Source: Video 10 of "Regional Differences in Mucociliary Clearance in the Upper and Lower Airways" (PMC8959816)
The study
The authors track fluorescent beads on airway surfaces of freshly euthanised mice, comparing clearance in the nasal cavity (posterior nasopharynx) with that in the trachea, and examine how mucus is organised on each surface.

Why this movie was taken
It is a test made on the ventral wall of a mouse trachea. Connective and epithelial tissue was dissected away between cartilage rings, leaving a small breach without epithelium. The printed label and arrow mark this as "Mucus blanket across region devoid of epithelia". Fluorescent beads (bright spots in the greyscale image) were then aerosolised onto the outside of the trachea, so they can land on the surrounding outer tissue and on whatever spans the breach, on its outer (basolateral) side. Near the end a pipette is inserted at the breach. Single panel; scale bar 500 µm. Bead size, mouse strain, head-to-tail orientation and frame timing are not stated for this movie; no clock is printed. Similar preparations were made in 6 mice.

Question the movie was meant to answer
Is there a layer of material across the breach, and how do beads placed on it behave over time?

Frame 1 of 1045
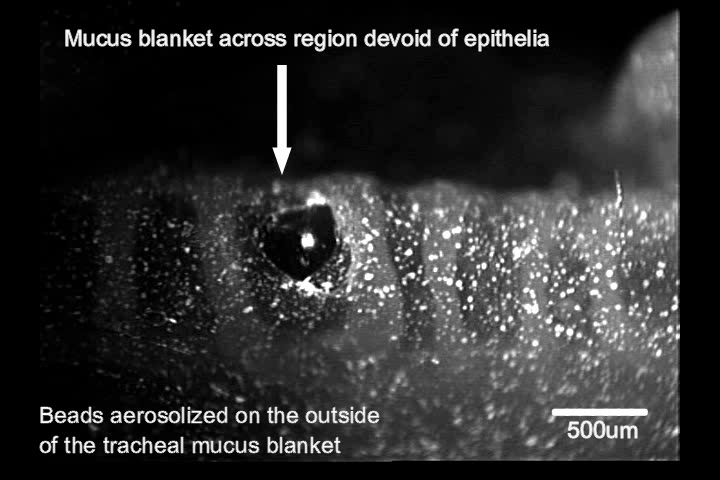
This is the outer, ventral wall of a mouse trachea, with paler bands that are probably cartilage rings alternating with darker connective tissue. The airway epithelium lies on the hidden inner face. There, in the normal trachea, secretory cells release mucins and ciliated cells beat in coordinated waves, driving mucus and trapped particles toward the larynx. Cilia can keep beating for some time after death, so transport can still be tested in this preparation.

Dissection has opened a gap roughly 400 µm across between two rings, removing the local cilia. If mucus forms a cohesive sheet, it could span this gap and be pulled along by ciliated cells beyond its edges, carrying beads attached to its outer side. Without such a layer, beads should fall through into the lumen or stay on the rim.

At this point beads are scattered over the outer tissue, which has no cilia to move them, and so serve as a stationary reference. They are densest along the lower rim of the breach. The opening itself is dark apart from a bright central spot, which could be beads held on a film, beads deeper in the lumen or a reflection. One frame cannot show motion, nor distinguish mucus from a liquid film or leftover matrix.

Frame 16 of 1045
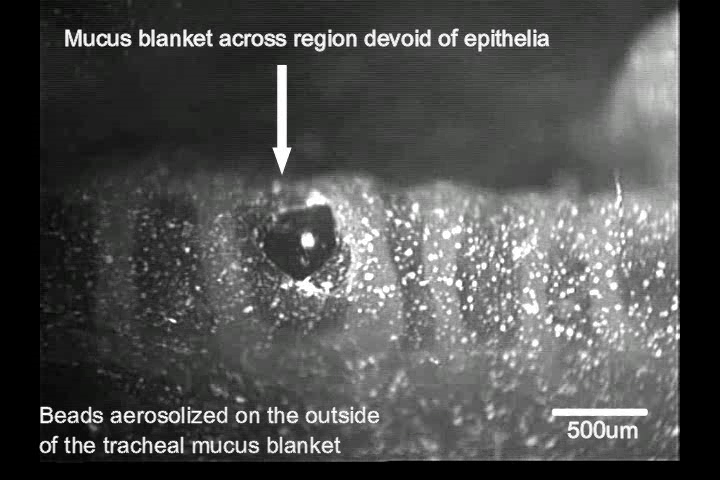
The preparation is now receiving an aerosol: a haze brightens the whole field, including the space outside the trachea, and brief streaks there are probably droplets in flight. Because this veil also covers the breach, its slightly paler interior cannot be read as mucus filling it. The beads seen at the start were therefore already in place, perhaps from an earlier puff.

The tracheal tissue and its beads hold position, as expected where no cilia face outward, and the breach keeps its outline. Inside it, the central bright spot stays put with the same size, and a fainter curved glint between it and the lower rim, present from the first frame, also keeps its place and strength. If these are reflections from a film across the gap, the first breath of spray has not yet dimpled it; a stiff layer, a weak jet at this depth or liquid deeper in the lumen would all look the same. No beads are yet clearly landing on or travelling across the breach, so ciliary transport remains untested.

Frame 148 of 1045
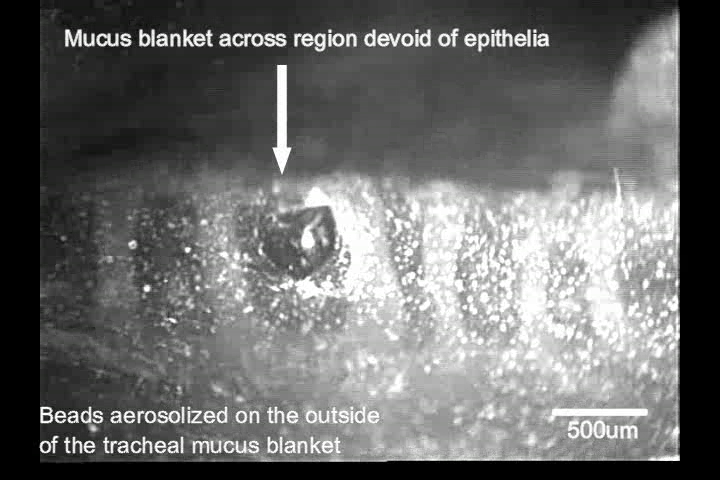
The outer tracheal wall is collecting more aerosol, and spray is now also landing on whatever spans the breach. New bright spots appear on the tissue, including a few over the sparsely loaded rings, and the wall brightens strongly on the more heavily loaded side, though part of this is haze and saturation, so brightness cannot be used to count beads. Within the opening, small specks appear beside the central highlight by about frame 50, and a sharp one arrives near the lower rim at about frame 145 and stays. They are probably bead clusters or droplets held on a surface, since in an open hole they should have fallen out of focus into the lumen.

The central highlight gains an extension toward the upper rim from about frame 90. By the end it is a drop with a curved tail, while a second streak grows beside it on the heavily loaded side. A highlight that changes shape while the rim holds still suggests a flexible or newly wetted surface across the gap, perhaps mucus bowed by the spray or collecting liquid. Liquid pooling on the far luminal wall could reflect similarly. No bead is yet clearly carried across, so ciliary pulling remains unproven.

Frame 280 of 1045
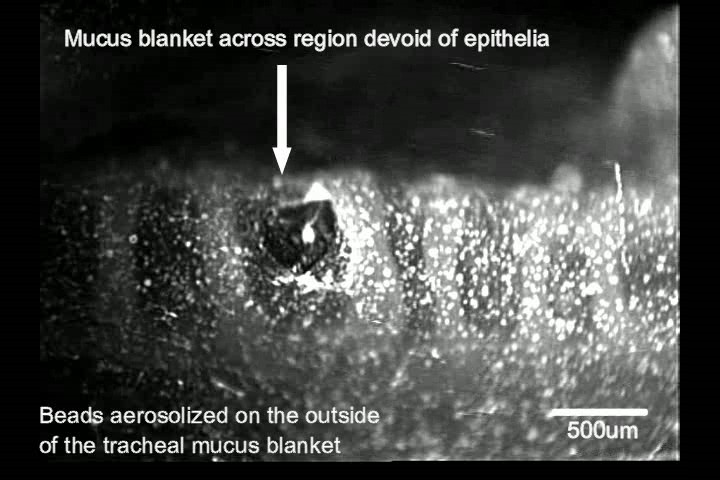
The aerosol is clearing and the layer in the breach is now visibly holding deposits, which creep instead of staying fixed. Two specks and then a larger clump land just inside the lower rim by about frame 171. Over the next 100 frames the clump shifts about 27 µm relative to the wall, toward the lower rim and the heavily loaded side, and a neighbouring speck moves about 20 µm toward the same rim. They arrive one at a time and sit near the rim, which fits capture on a spanning film better than beads uncovered on the deeper wall by clearing haze.

The outer wall keeps a dense coat of beads that hold their pattern to within a micrometre or two, as expected on tissue without cilia, although the whole preparation shifts about 30 µm as one piece between frames 255 and 275. Against this fixed coat, the creep is real.

The central highlight keeps its drop shape and tail while the streak beside it fades, so the surface is probably relaxing as the jet weakens or liquid redistributes. Creep toward the nearest rim suits draining or a sagging, tethered layer; it is too short and too local to show pulling by cilia.

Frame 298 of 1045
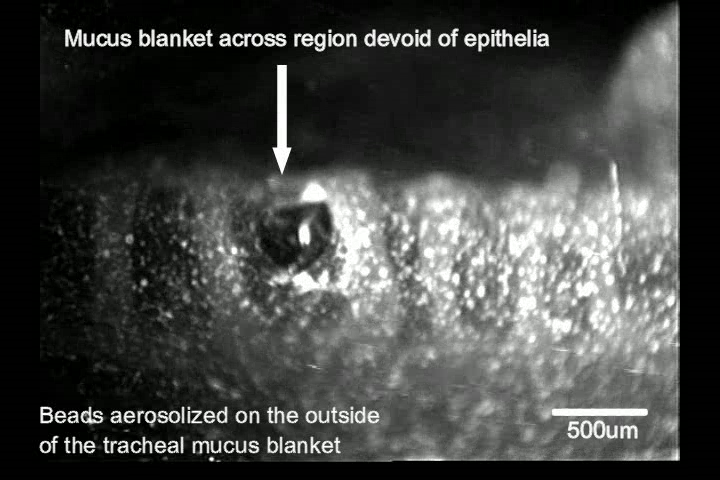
The system shows no clear biological change here; the focal plane is moving, so the loss of sharp beads is not clearance. The beads on the outer wall swell and blur together while keeping the same arrangement, and the whole trachea shifts slightly as one piece by the end. The coat therefore still fits passive attachment to tissue without cilia.

Within the breach, the drop-shaped highlight shortens into an oval, its thin tail fades, and the fine specks in the lower part become hard to see. Defocus could explain all of this, although a wet surface still relaxing might add to the change in shape. Faint curved bands now show in the dark interior. They could be folds in a spanning mucus layer or contours of the far luminal wall, and the frames cannot separate these. No bead can be followed across the gap, so neither mucus continuity nor pulling by cilia beyond the edges gains support yet.

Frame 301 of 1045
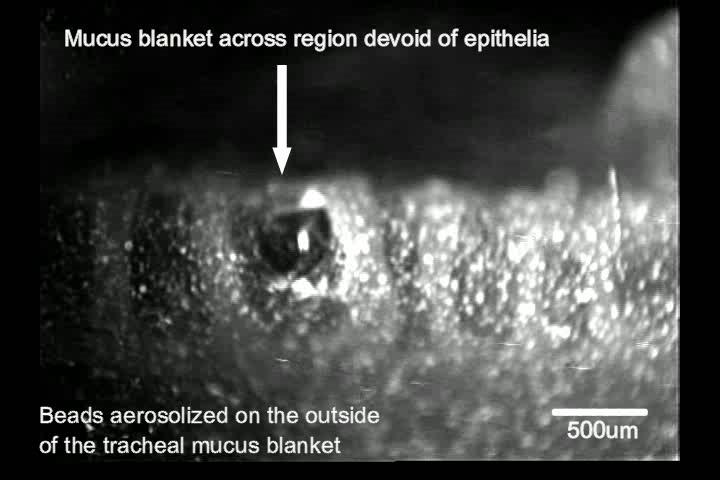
The trachea shows no new biological response over these few frames; it shifts as one piece. Beads on the outer wall, the ring bands, both bright edges of the breach and the highlight inside it all move the same short way, roughly 30 µm toward the lower rim, and keep their spacing. Ciliary transport would instead carry material within the breach past a stationary rim, so this is probably the preparation or stage being nudged, or the view moving as focus is adjusted. Any bead motion must therefore be judged against the surrounding wall.

The highlight stays a compact oval and travels with the rim, so the reflecting surface is probably coupled to the trachea. Mucus anchored around the gap would do this, but so would wet tissue on the far luminal wall, and the faint curved bands do not settle which. No bead crosses the gap, leaving cohesion and ciliary pulling untested.

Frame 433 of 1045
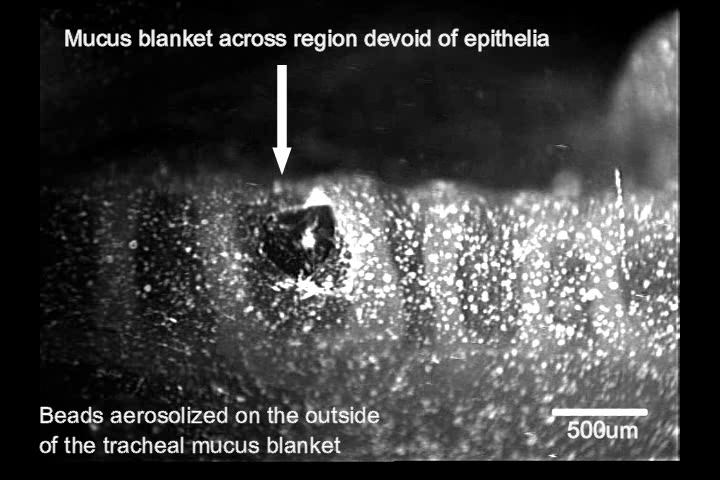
The layer in the breach keeps creeping toward the lower rim while the trachea itself moves only as a rigid body. The whole preparation shifts about 45 µm further by frame 313, drifts back and settles by about frame 389, and the wall is back in focus within about 20 frames. Throughout, the outer coat keeps its pattern, as expected where no cilia face outward. Many of its spots are tens of micrometres wide, so they are probably droplets or bead clusters instead of single beads.

Measured against that wall, the clump that landed near the lower rim slides a further 20 µm or so toward the heavily loaded side and joins the bead cluster on the rim by about frame 390. A speck deeper in the opening moves about 15 µm the same way. This slow sliding of deposits over a gap fits a soft film carrying them, and makes the far luminal wall an unlikely support, since wall-bound specks should not move against the rim.

The highlight regains its curved tail as the wall sharpens, so its earlier shortening was mostly defocus. Material is being gathered at one edge instead of crossing the gap; drainage or shrinkage would do this as well as distant cilia, so ciliary pulling is not shown.

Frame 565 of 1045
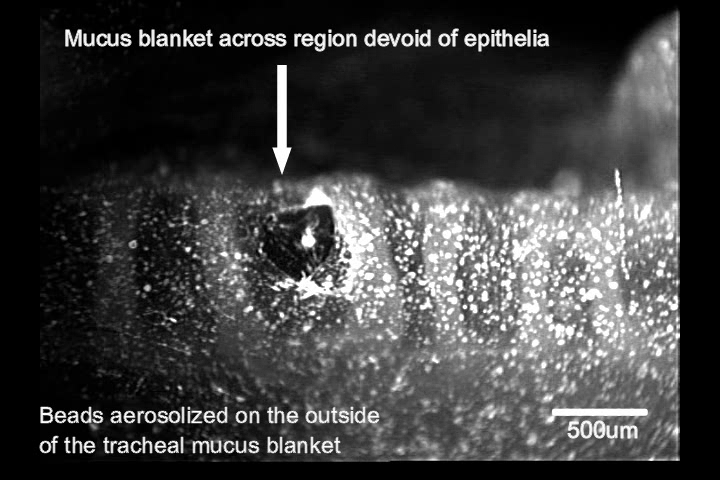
The layer in the breach is being drawn toward one point on the lower rim while the surrounding wall stays put, clear evidence of a soft, continuous material there. Specks throughout the lower half of the opening on the lightly loaded side drift together toward the bead cluster on the rim. Those nearest to it move about 15–20 µm in this interval, those near the opposite edge only about 5 µm, and specks on the tissue move less than 1 µm. Such a gradient means the sheet is held at its far edge and stretched or gathered at the other, instead of sliding through as a whole.

The highlight gradually loses its bright connection to the curved tail and becomes a compact oval with a faint separate arc. Toward the lower rim, thin streaks now fan into the same point. They are probably folds or strands in mucus drawn taut as liquid drains or dries; a liquid film retracting from cut tissue could look similar.

The last airborne streaks fade by about frame 499, so later changes are unlikely to be driven by the spray. The drift runs diagonally, partly along the airway, but ciliary transport should carry the whole layer the same way and bring new specks in behind it, which is not seen.

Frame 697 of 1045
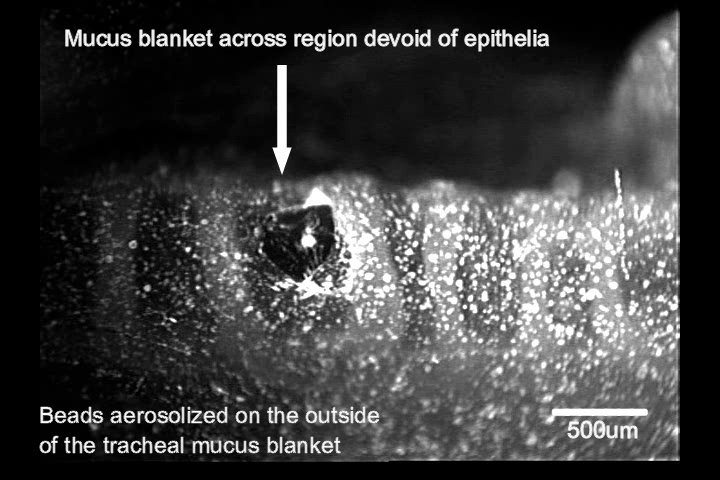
The layer in the breach keeps being drawn toward its attachment on the lower rim at an unchanged pace, so it has not yet reached a resting shape. Specks nearest that point move about another 20 µm and those near the opposite edge about 5 µm, while the rim and outer beads hold to within a micrometre, so neither refocusing nor stage movement explains it. One bright spot that began well inside the opening has reached the rim cluster by the end.

The remnant of the curved tail shrinks to a small faint patch beside the highlight, which becomes rounder. The streaks near the lower rim grow more distinct and persist from frame to frame. They run mostly across the airway's length and converge where the specks are heading, whereas cilia beyond the gap should pull mainly along the airway. They are therefore more likely mucus strands or folds under tension where the layer sticks to cut tissue, perhaps as liquid drains or dries. Exposed connective-tissue fibres would not carry specks along with them.

The breach stays much sparser in beads than the adjacent wall. Gathering at the rim removes a few deposits, but no bead crosses to the far side, so directed ciliary transport remains unshown.

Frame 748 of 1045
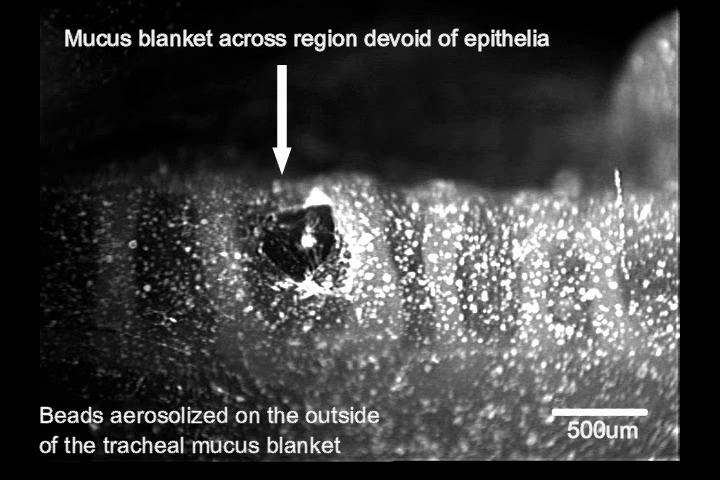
The layer in the breach is still creeping, though the movement is too slow to notice in so few frames. The fan of strands converges on the same place at the lower rim and the compact highlight stays in position, but specks nearest that place move about 6 µm closer to it while the surrounding wall stays fixed. That is the same pace as before, so the pull has not run down.

If this is mucus, it is probably tethered to cut tissue all round and slowly gathered at its strongest attachment as liquid drains or evaporates. Cilia beyond the gap might add a weak pull, but specks near the opposite rim hardly move, so the layer is being deformed where it hangs and is not being conveyed across. Loss of ciliary drive, edges that grip too strongly, or mucus that is not a free-moving sheet in the trachea could each explain this.

Stationary tissue fibres or a wet far wall would not give this graded drift, so a spanning film is now the better reading. Whether it is cohesive enough to be a mucus blanket will need a mechanical test, since passive watching cannot separate it from a thin liquid film.

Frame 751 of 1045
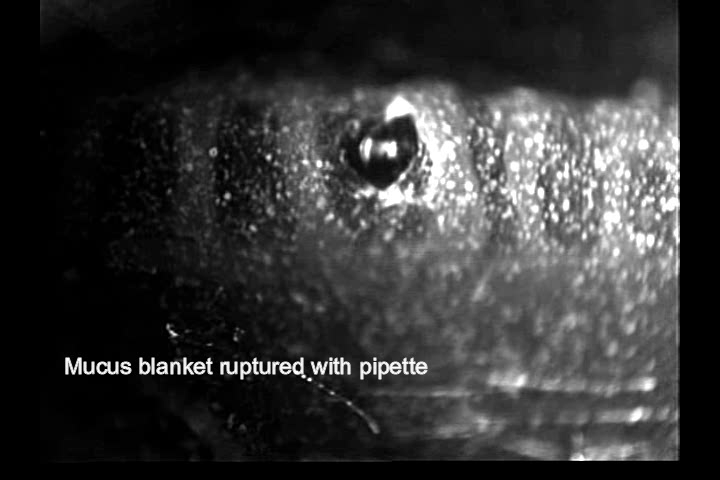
The layer in the breach has passed from a stranded surface to a smooth, mirror-like one, but the change itself was not filmed. The recording cuts to a new view labelled as rupture with a pipette, with an unknown time gap. It is the same trachea: the bright corner of the rim and nearby bead clusters are recognisable, so the outer coat is still passively attached.

Inside the gap, the fan of strands and the specks among them are gone, and two crisp highlights lie side by side on a uniformly dark interior. Slight softness of the wall cannot fully explain that loss. A film that was rewetted or re-formed, its surface tension smoothing the folds, is probable, and continued gathering of the specks at the rim could have cleared the rest. Torn tissue fibres look less likely as the strands' source.

An already open hole with wet luminal wall beneath could reflect similarly. No pipette is visible in the breach, so rupture, the real cohesion test, is not yet shown.

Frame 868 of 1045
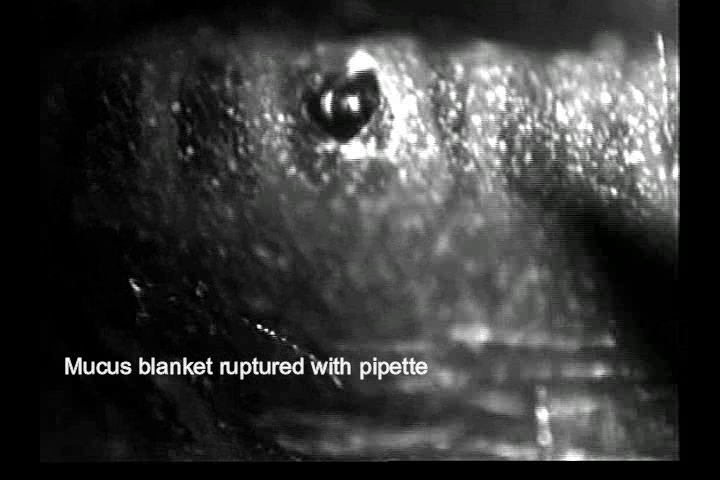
The layer in the breach stays smooth and intact-looking while the pipette approaches, so its cohesion has still not been tested. For most of the interval nothing changes in the gap: the paired highlights keep their shape and the outer beads keep their pattern, with no sign of ciliary transport. A dark, defocused wedge then comes over the heavily loaded side, probably the pipette or its shadow. The beads beneath it dim because they are screened, not because they are cleared.

By the end the whole trachea has moved by nearly one breach width, probably pushed by the pipette or repositioned with the stage. Rim, outer beads and highlights travel together, and the highlights only soften slightly with focus. The reflecting surface is therefore carried with the tissue and keeps roughly its curvature, as a mucus film anchored to the cut edges would. A wet luminal wall would also move this way. The wedge has not visibly reached the gap, so no rupture is shown yet.

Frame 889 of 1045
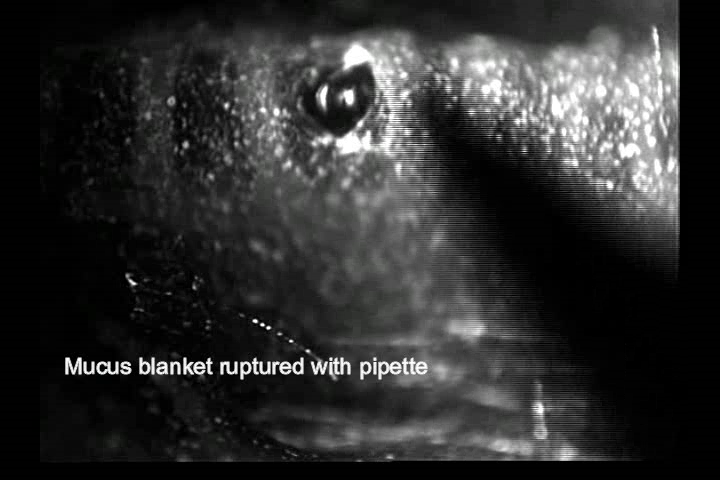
The layer in the breach remains smooth and intact-looking, and its cohesion is still untested because the pipette is only approaching. The wedge advances, withdraws almost completely around frame 875, then returns more sharply outlined, ending less than one breach width from the rim. As it withdraws, the beads it had covered reappear on the outer wall. This confirms that they were screened rather than cleared, and that the outer coat is still passively attached.

Early on, the trachea makes a small shift as one piece, then holds nearly still as the pipette returns, so the tissue shows no clear sign of being pushed yet. The paired highlights keep their arrangement and merely sharpen along with the wall, which is probably refocusing. A surface already pierced or draining should distort them. Their stability therefore suggests an undisturbed wet surface, but cannot separate a mucus film across the gap from liquid on the far luminal wall. No bead moves across the breach, so ciliary transport also remains unshown.

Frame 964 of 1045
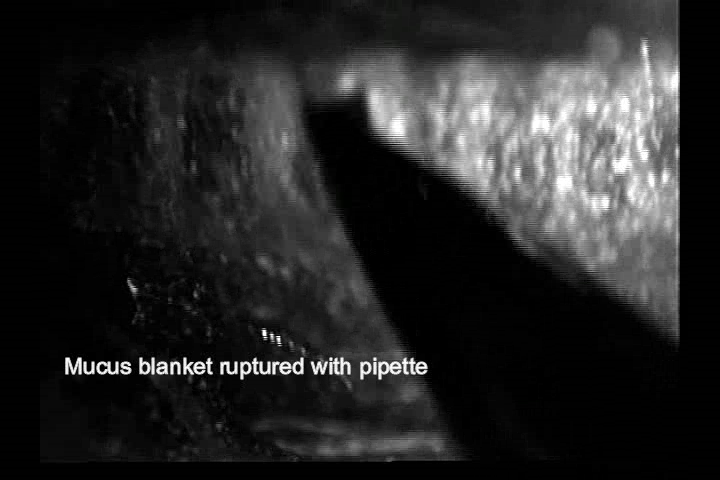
The layer across the breach ruptures in this interval, which shows that a real, mechanically continuous film was there. While the pipette only hovers over the opening the paired highlights are undisturbed, as late as frame 921. At frame 923, with the tip against the rim, they fuse into one broad band, and over the next frames the reflection moves toward the upper rim while the wall shifts and blurs, so the film is being bent by the touch.

By frame 935 the film has torn: a smooth oval hole, nearly 300 by 400 µm, has opened beside the pipette, bounded by a thick, bright free edge, with film still stretched between that edge and the lightly loaded rim. The edge recoils about 100 µm toward that rim within four frames, then halts short of it, and part of the sheet remains. The liquid on a far luminal wall could not tear like this.

As the tip draws back it carries a bright blob, and at frame 953 a kinked thread with two bright borders runs from the tip to the rim, with open gaps on both sides of it. Sticking to the pipette and drawing out into a thread suits viscoelastic mucus better than watery liquid. The tip then sweeps back over the opening and by frame 964 covers it, pushing the wall. Nothing here reports ciliary transport.

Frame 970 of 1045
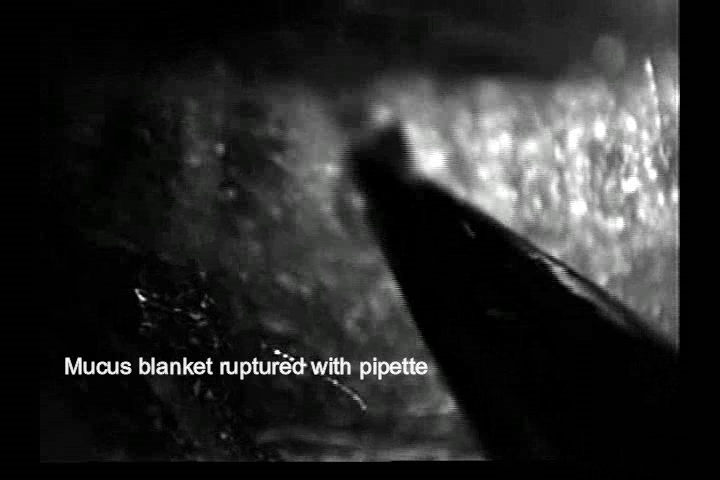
The pipette is now deforming the tracheal wall, so it is mechanically engaged with tissue at the breach. Between frames 964 and 968, beads beside the tip move with it and travel roughly twice as far as glints and beads farther away. A stage movement should carry everything together, so this uneven shift supports the earlier impression of pushing. The motion has essentially stopped by frame 970.

The tip and nearby beads also blur while more distant beads stay sharp and the shaft becomes clearer. The flexible connective tissue between the cartilage rings has therefore probably been pressed inward with the tip, though tilting of the preparation could contribute.

The tip hides the gap, so these frames do not show what has become of the torn film or of the thread drawn from it. Outer beads still adhere as their tissue is displaced. This movement is imposed by the pipette, not by cilia.

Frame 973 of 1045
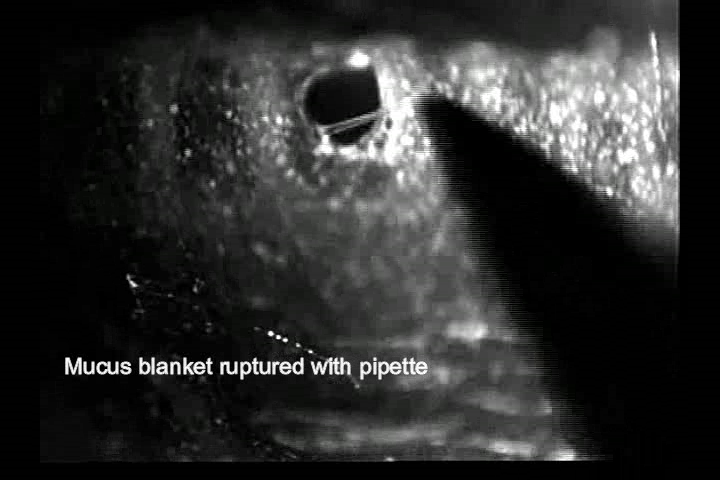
The torn layer is reduced to a single ribbon across an otherwise open hole. As the pipette lifts out through frame 971, the pressed-in wall springs back and refocuses by about frame 973, as expected of an elastic wall braced by cartilage rings. The outer bead coat is still attached.

With the rim sharp again, no smooth highlight is left and most of the interior is almost uniformly black. Two thin, nearly parallel lines cross the lower part of the hole, anchored at both edges. They resemble the double-bordered thread that had run from the rim to the pipette tip, so they are probably the same material, or a remaining strip of film, released by the tip and caught on the opposite edge. Paired bright borders suggest the two edges of one ribbon or thick strand, lit as its rounded sides.

A strand that survives stretching, sticks to tool and tissue and still spans some 300 µm suits viscoelastic mucus better than a watery film. Torn connective-tissue fibres could look alike in this view, but were not seen in the opening before the layer was torn. Ciliary transport remains unshown.

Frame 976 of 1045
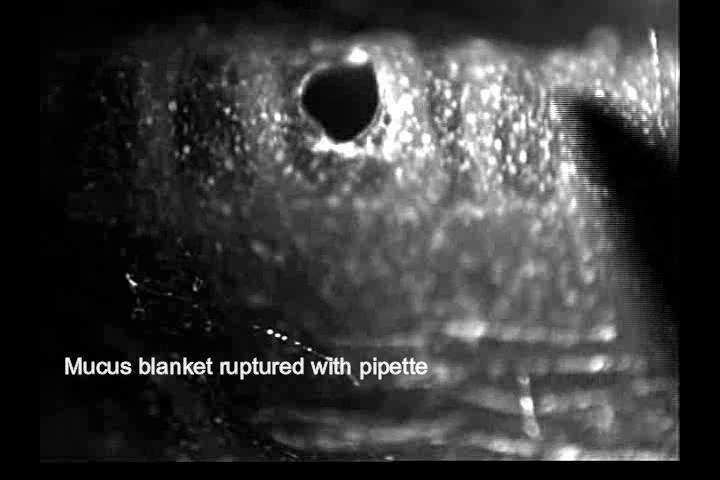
The last visible remnant spanning the breach has let go, leaving an open hole. By frame 975 the paired lines have tilted, with their end on the heavily loaded side slipping about 50 µm toward the lower rim. By frame 976 they are gone while the rim and nearby beads stay sharp, so defocus cannot explain the loss.

Sliding attachments suit soft, wet material retracting under tension and surface forces better than torn connective-tissue fibres, which should stay rooted in the wall. The ribbon is probably pulled into the rim by its own elasticity and surface tension, as the free edge of the sheet was when it first tore. A watery film could also retract, but would be unlikely to have been drawn into a thread first. The final break falls between frames.

The pipette withdraws along the wall, with no strand now visible between it and the breach. The beads it uncovers are still attached to the outer tissue. The collapse reflects mechanical failure, and ciliary transport remains unshown.

